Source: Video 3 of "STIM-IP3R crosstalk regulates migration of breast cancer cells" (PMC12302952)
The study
The authors delete the endoplasmic reticulum calcium sensors STIM1, STIM2 or both in human breast cancer cell lines by CRISPR/Cas9, and examine cell migration and the calcium released from the endoplasmic reticulum through IP3 receptors.

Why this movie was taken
It is the STIM2-knockout MDA-MB-231 example in a set that also has wild-type, STIM1-knockout and double-knockout cells. Cells are loaded with Cal-520 (greyscale, brighter when cytosolic calcium rises), the calcium buffer EGTA, and caged IP3. The bath holds only 70 µM calcium, to avoid store-operated entry. Imaging is by TIRF (100x objective), so only the part of the cell next to the coverslip is seen. A 1-s 405-nm laser pulse releases IP3 at 10 s (frame 500). Acquisition was at 50 frames per second, 10 s before and 60 s after the pulse; many frames in this file are repeats. Single panel; inset bar gives intensity (100 to 250). About 0.22 µm per pixel as acquired; no scale bar or clock.

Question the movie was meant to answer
In cells lacking STIM2, does the calcium signal change after IP3 is released, and if so when, where and with what spatial pattern?

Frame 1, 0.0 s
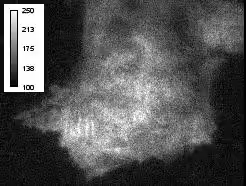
This STIM2-knockout breast cancer cell appears to be at rest, ten seconds before any IP3 is released, with its cytosolic calcium presumably held low. It is spread against the coverslip, with an angular edge and a tapering protrusion, and part of a neighbour lies beside it. Normally, SERCA pumps load the endoplasmic reticulum with calcium, and IP3 receptors in its membrane stay mostly shut until they bind IP3 together with a little calcium. Calcium from one open channel can then recruit its clustered neighbours, giving a brief local puff; if release spreads between clusters, it becomes a cell-wide wave. STIM2 senses small drops in store calcium and, in other work, activates Orai entry channels; this cell lacks it but keeps STIM1.

The laser will uncage IP3 and bypass surface receptors, while low bath calcium limits entry, so the test is mainly of store release. EGTA should hinder spread between clusters and keep puffs distinct. Cal-520 now gives a modest, uneven signal across the footprint, with brighter patches centrally and near the protrusion's base. In TIRF, these could simply reflect closer contact with the glass or more dye-filled cytoplasm, and one frame cannot separate them from spontaneous release.

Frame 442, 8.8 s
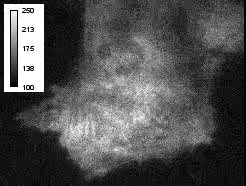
The cell is not silent before the laser: at least three places near the glass probably release calcium in brief puffs. A site on the free-edge side of the cell flashes at 0.2, 2.4 and 8.8 s, and the central patch once at 0.5 s; both stay local and are gone within about 0.2 s. A third site, between the protrusion's base and the cell centre, flashes at 1.2 s, brightens slowly from about 5 s, then from 7.2 s switches on and off repeatedly at one fixed spot: for up to half a second at 7.2 to 7.7 s, briefly at 7.9 s, and again from 8.4 s until just before 8.8 s ends.

Small IP3-receptor clusters opened by resting IP3, or by a little leaked from the cage, would give this: channels recruit one another, then close, while EGTA and diffusion clear the calcium. The third site is unusual, because puffs in other cells typically last only some tens of milliseconds at half height (PMC9996433). It could be a cluster that closes poorly, or a plasma-membrane channel, though low bath calcium would weaken entry. A passing vesicle would not explain repeated flashing in place.

The cytosol around these sites stays at baseline, and no wave forms. Without STIM2, then, resting release is present and, at one site, frequent.

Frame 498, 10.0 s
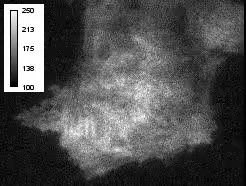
One small patch of endoplasmic reticulum probably releases calcium twice in quick succession, still before the IP3 pulse takes effect. Cal-520 flares in a compact spot between the protrusion's base and the cell centre at 9.2 s, is back to baseline by 9.4 s, flares again at the same place at 9.6 s and is gone by 9.8 s. This is the same region as the 7.4 s flash, perhaps the same site. Repetition at a fixed point makes a passing vesicle less likely and favours an anchored IP3-receptor cluster; in other cells, puffs recur at immobile sites near the plasma membrane. A calcium entry channel remains possible, though low bath calcium would weaken its signal.

The channels evidently recover within about 0.4 s, which suggests that the local store is not exhausted. EGTA probably helps keep neighbouring clusters from being recruited. At 10.0 s, as the laser is due, the rest of the cell is unchanged, so any response to uncaged IP3 must be judged against this active site.

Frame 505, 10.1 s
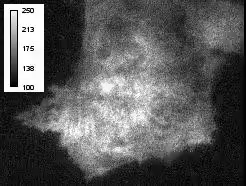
The already active site between the protrusion's base and the cell centre releases calcium again about 0.1 s after the laser is due, and this flash is probably not yet an answer to the new IP3. Cal-520 flares there in one compact patch, quiet at 10.0 s, and reaches the top of the display range, so its true peak may be higher. The site had been on for about half of the preceding 3 s, so a chance repeat is likely. In HEK cells the puffs evoked by photoreleased IP3 began after about 0.4 s on average (PMC5702060), although an already excitable site might respond sooner.

At the same moment the signal over the whole footprint steps up by about 14%, and the neighbour's by about 7%. Calcium released that fast everywhere is possible, but the wild-type and double-knockout cells filmed in the same way also step at once, by about 6 to 8%. Part of the step is therefore more likely an effect of the laser on the dye or the illumination than a calcium response.

No wavefront leaves the puff, consistent with EGTA limiting spread. Loss of STIM2 evidently does not prevent local release.

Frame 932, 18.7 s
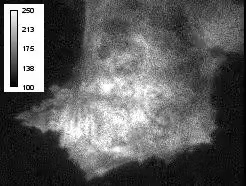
The STIM2-knockout cell now answers IP3 with more frequent puffs at several sites, while its cytosolic calcium climbs. The site between the protrusion's base and the cell centre switches on and off repeatedly from 10.1 s, with openings that lengthen from a fraction of a second to about one second at 15 to 16 s. The strongest event is elsewhere: the site on the free-edge side that flashed before the pulse fires a broad burst at 15.0, 15.4 to 15.7, 16.0 and 16.3 s, and again at 18.7 s. Single puffs also appear just inside the corner farthest from the protrusion at 11.9 s and at the central patch at 17.2 s. These are probably separate IP3-receptor clusters, and the burst may be several channels reopening before residual calcium has cleared.

Under the puffs, Cal-520 over the whole footprint drifts up from about 13 s, reaching roughly 20 to 25% above rest, including the step at the pulse. The neighbour keeps its small step but adds only a few per cent, arguing against a general illumination change. Calcium from many puffs, plus diffuse release through scattered receptors, may be outpacing EGTA and the pumps. The burst fades with distance and does not become a wave.

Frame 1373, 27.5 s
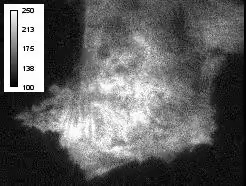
One release site now stays open for seconds while the cell's calcium rise slows toward a plateau. The site between the protrusion's base and the cell centre is on without a visible break from about 18.2 to 23.4 s, shuts abruptly for about 2.5 s, reopens at 25.9 to 26.6 s and again from 27.2 s. Its halo reaches nearly the same height each time and then drops at once, as if the same few channels were held open or reopened too fast to separate. Puffs in other cells last about a tenth of a second or less, so this is not ordinary puff behaviour; a cluster in which channels keep re-exciting each other, or a plasma-membrane channel, could explain it. Local store calcium, if that is the source, is not exhausted by 5 s of release.

The central patch adds brief puffs at about 21.5, 22.1 to 22.4, 23.3 and 25.6 s. Across the footprint Cal-520 still creeps up, from a little over 20% to about 27% above rest, with no wavefront, while the neighbour hardly changes apart from one local flash at 22.2 s.

In other cells, puffs give way to diffuse release as global calcium rises (PMC7253181); here puffs continue on top of the rise. Low bath calcium makes entry an unlikely main source, but slow clearance by the pumps could contribute.

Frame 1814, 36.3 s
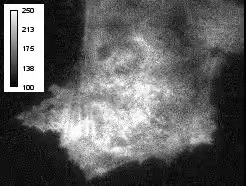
The cell has reached its calcium plateau, at close to 30% above rest, and release now comes from additional sites. The site between the protrusion's base and the cell centre stays on until 29.0 s, flickers to 30.2 s, is quiet, holds open again from 32.0 to 33.0 s, then breaks into shorter openings until 34.9 s and falls silent. The shortening openings could mean falling IP3, a partly drained local store or calcium inhibition of the receptors, which the movie cannot separate.

Brief puffs appear deeper in the cell body, away from the free edge, at 28.1, 35.0 and 36.1 s, and at the tip of the free edge at 34.2 s; the central patch flashes at 30.6 s. Each is gone within about 0.2 s and none spreads, so these are probably independent IP3-receptor clusters, some first seen firing about 20 s after the pulse. That suggests IP3 is still present across the cell.

The steady background fits release and removal near balance. SERCA may be recycling released calcium into the store, since little can enter from outside, though slow clearance would look similar. Lack of STIM2 thus does not stop local release from being sustained.

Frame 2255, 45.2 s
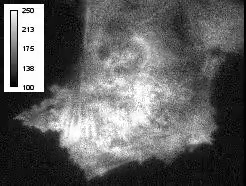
The cell's centre now releases calcium in a train of bursts, about one a second, on top of an unchanged plateau. The central patch flares at 36.5 to 37.1, 37.9 to 38.2, 38.9, 39.7 to 40.0 and 40.4 to 40.8 s, and after a pause once more at 43.0 s, with a weaker brightening beside it at 43.6 s. Each burst lasts a few tenths of a second and lights the same irregular area, so either one extended cluster or neighbouring clusters that recruit one another are probably firing together. The pauses may be the time the receptors need to recover from calcium inhibition or the local store needs to refill.

The site between the protrusion's base and the centre, quiet since about 35 s, reopens at 40.8 s as the central train ends and stays on until 42.2 s, then flickers at 42.5 to 43.9 s. The two overlap only briefly at 40.4 to 40.9 s, and earlier bursts at the centre left this site silent, so coupling between them is possible but chance is as likely. The deeper site in the cell body also puffs at 42.0 s.

No wave leaves the centre, so release remains local. Without STIM2, the store can evidently still supply repeated release 30 s after the pulse.

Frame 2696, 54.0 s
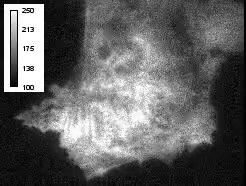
The cell holds its calcium plateau while release breaks up into scattered single puffs; the trains and long openings seen earlier have stopped. The deeper site in the cell body flashes at 45.5, 46.3, 50.6 to 50.8 and 52.9 s, the tip of the free edge at 47.0 s, a spot along the free edge at 46.3 s, and the central patch at 51.7 s. The site between the protrusion's base and the centre opens only briefly, at 47.9, 48.2 and 49.1 to 49.4 s; it is on for under a tenth of this interval, against about two thirds in the first 17 s after the pulse. Most events are over within about 0.2 s and none spreads. Less IP3, a partly drained store or receptor inhibition could each make clusters fire singly.

The protrusion brightens slowly, already high at 45 s, and drops back at about 49 s. That is much slower than a puff and more likely reflects the protrusion settling closer to the glass.

The background stays about 30% above rest. A plateau that persists as puffs thin out would fit diffuse release through scattered receptors, which in HEK cells sustains the global signal after puffs stop (PMC7253181); slow removal by pumps could also contribute.

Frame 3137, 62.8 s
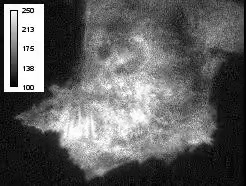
The cell fires a strong puff at a place not seen active before, the corner of its footprint farthest from the protrusion, about 51 s after the pulse. Cal-520 there jumps by more than half within about 0.2 s, peaks at 61.3 s, and is back at its starting level by 61.7 s. The signal fades with distance from the spot, and the cell edge does not visibly move. That abrupt rise and fast decay fit a peripheral IP3-receptor cluster opening briefly better than a ruffle or closer contact with the glass, implying that some IP3 and store calcium remain even at the cell's edge.

Elsewhere release is sparse: small single flashes come from the site between the protrusion's base and the centre at 57.2 and 60.0 s, the deeper site in the cell body at 56.9 s and the central patch at 58.2 s. The plateau persists without clear decline or a wave, so steady diffuse release and slow clearance both remain possible. The fine stripes at the protrusion's base keep their positions, so they more likely reflect folds or cytoskeletal bundles shaping the dye-filled layer near the glass than calcium release. Late release without STIM2 thus appears sparse, local and uncoordinated.

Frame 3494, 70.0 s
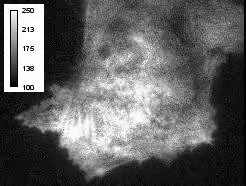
The STIM2-knockout cell ends the recording, 60 s after the pulse, still on its raised calcium plateau, about 30% above rest, with no clear fall and no travelling wave. Release and removal are probably near balance, although slow clearance would look similar.

Brief puffs continue. The site between the protrusion's base and the centre, nearly silent in the preceding interval, opens somewhat more often, at about 63.0, 64.1, 65.7, 66.9 and 68.8 to 69.2 s. The deeper site in the cell body flashes at 67.3 s, and a spot near the protrusion's base at 69.6 s. IP3 and store calcium evidently still suffice for clusters to open at scattered places a minute after uncaging.

The corner farthest from the protrusion stays about a tenth brighter from 65 s to the end, without another sharp puff. Such a lasting, shallow change could be the edge lying closer to the glass or weak continuing release.

Overall, after IP3 this cell combines local, repeated puffs with a broader sustained rise. Release therefore does not require STIM2; whether its loss changes puff number or size needs many cells of each genotype.

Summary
In this STIM2-knockout cell, calcium is released at several fixed places near the glass, probably by IP3-receptor clusters in the endoplasmic reticulum, while EGTA limits spread and pumps clear it. Release begins before uncaging: a free-edge-side site flashes at 0.2, 2.4 and 8.8 s, the centre at 0.5 s, and a site between the protrusion's base and the centre switches on and off repeatedly from 7.2 s. At the pulse the whole signal steps up by about 14%, partly perhaps an effect of the laser, then climbs from about 13 s to a plateau close to 30% above rest by about 30 s, held to 70 s. On top of this, the free-edge-side site bursts at 15 to 16.3 s, the first site stays open from about 18.2 to 23.4 s, and the centre fires about once a second from 36.5 to 40.8 s. Later release is mostly single puffs at scattered sites, including the far corner at 61.3 s. No wave forms. SERCA refilling probably helps sustain release, but store calcium was not measured.

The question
Yes, the signal changes after IP3 is released, as more frequent and longer local release at more sites plus a cell-wide sustained rise. The flash at 10.1 s proves little, because that site was already on about half the time. Stronger evidence is the slow climb from 13 s, hardly shared by the neighbour, the 15 s burst, and later sites not seen active before. The pattern is clear; timing of the first response is not, because of prior activity and the step at the pulse, and bright sites saturate the display. The wild-type and double-knockout examples also show local flashes and a step but only a small slow rise, whereas the STIM1-knockout and the LM2-4 STIM2-knockout examples rise more. With one cell each, this cannot show what STIM2 loss changes.

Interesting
First, one site fires before uncaging and then stays on for up to 5 s, at nearly constant height with abrupt ends. It may be a cluster that fails to close, or a plasma-membrane channel. I am confident of the behaviour, unsure of its cause. Test with an IP3-receptor blocker or knockout, calcium-free bath and tagged receptors.

Second, the rise lasts 60 s and outlives the busiest puffing. It looks strongest centrally and at the protrusion's base, but relative to rest it is of similar size over most of the footprint, which suggests diffuse release or slow clearance rather than local contact with the glass. I am confident of the rise, unsure of its source. Test with an ER calcium sensor, a membrane-bound reference dye and a laser-only control.

Third, different clusters take turns: the free-edge side, the first site, the centre, then the periphery. Local store emptying and refilling, or receptor recovery, could hand activity from place to place, but chance could too. Confidence is low. Test by mapping puffs with ER calcium in many cells.

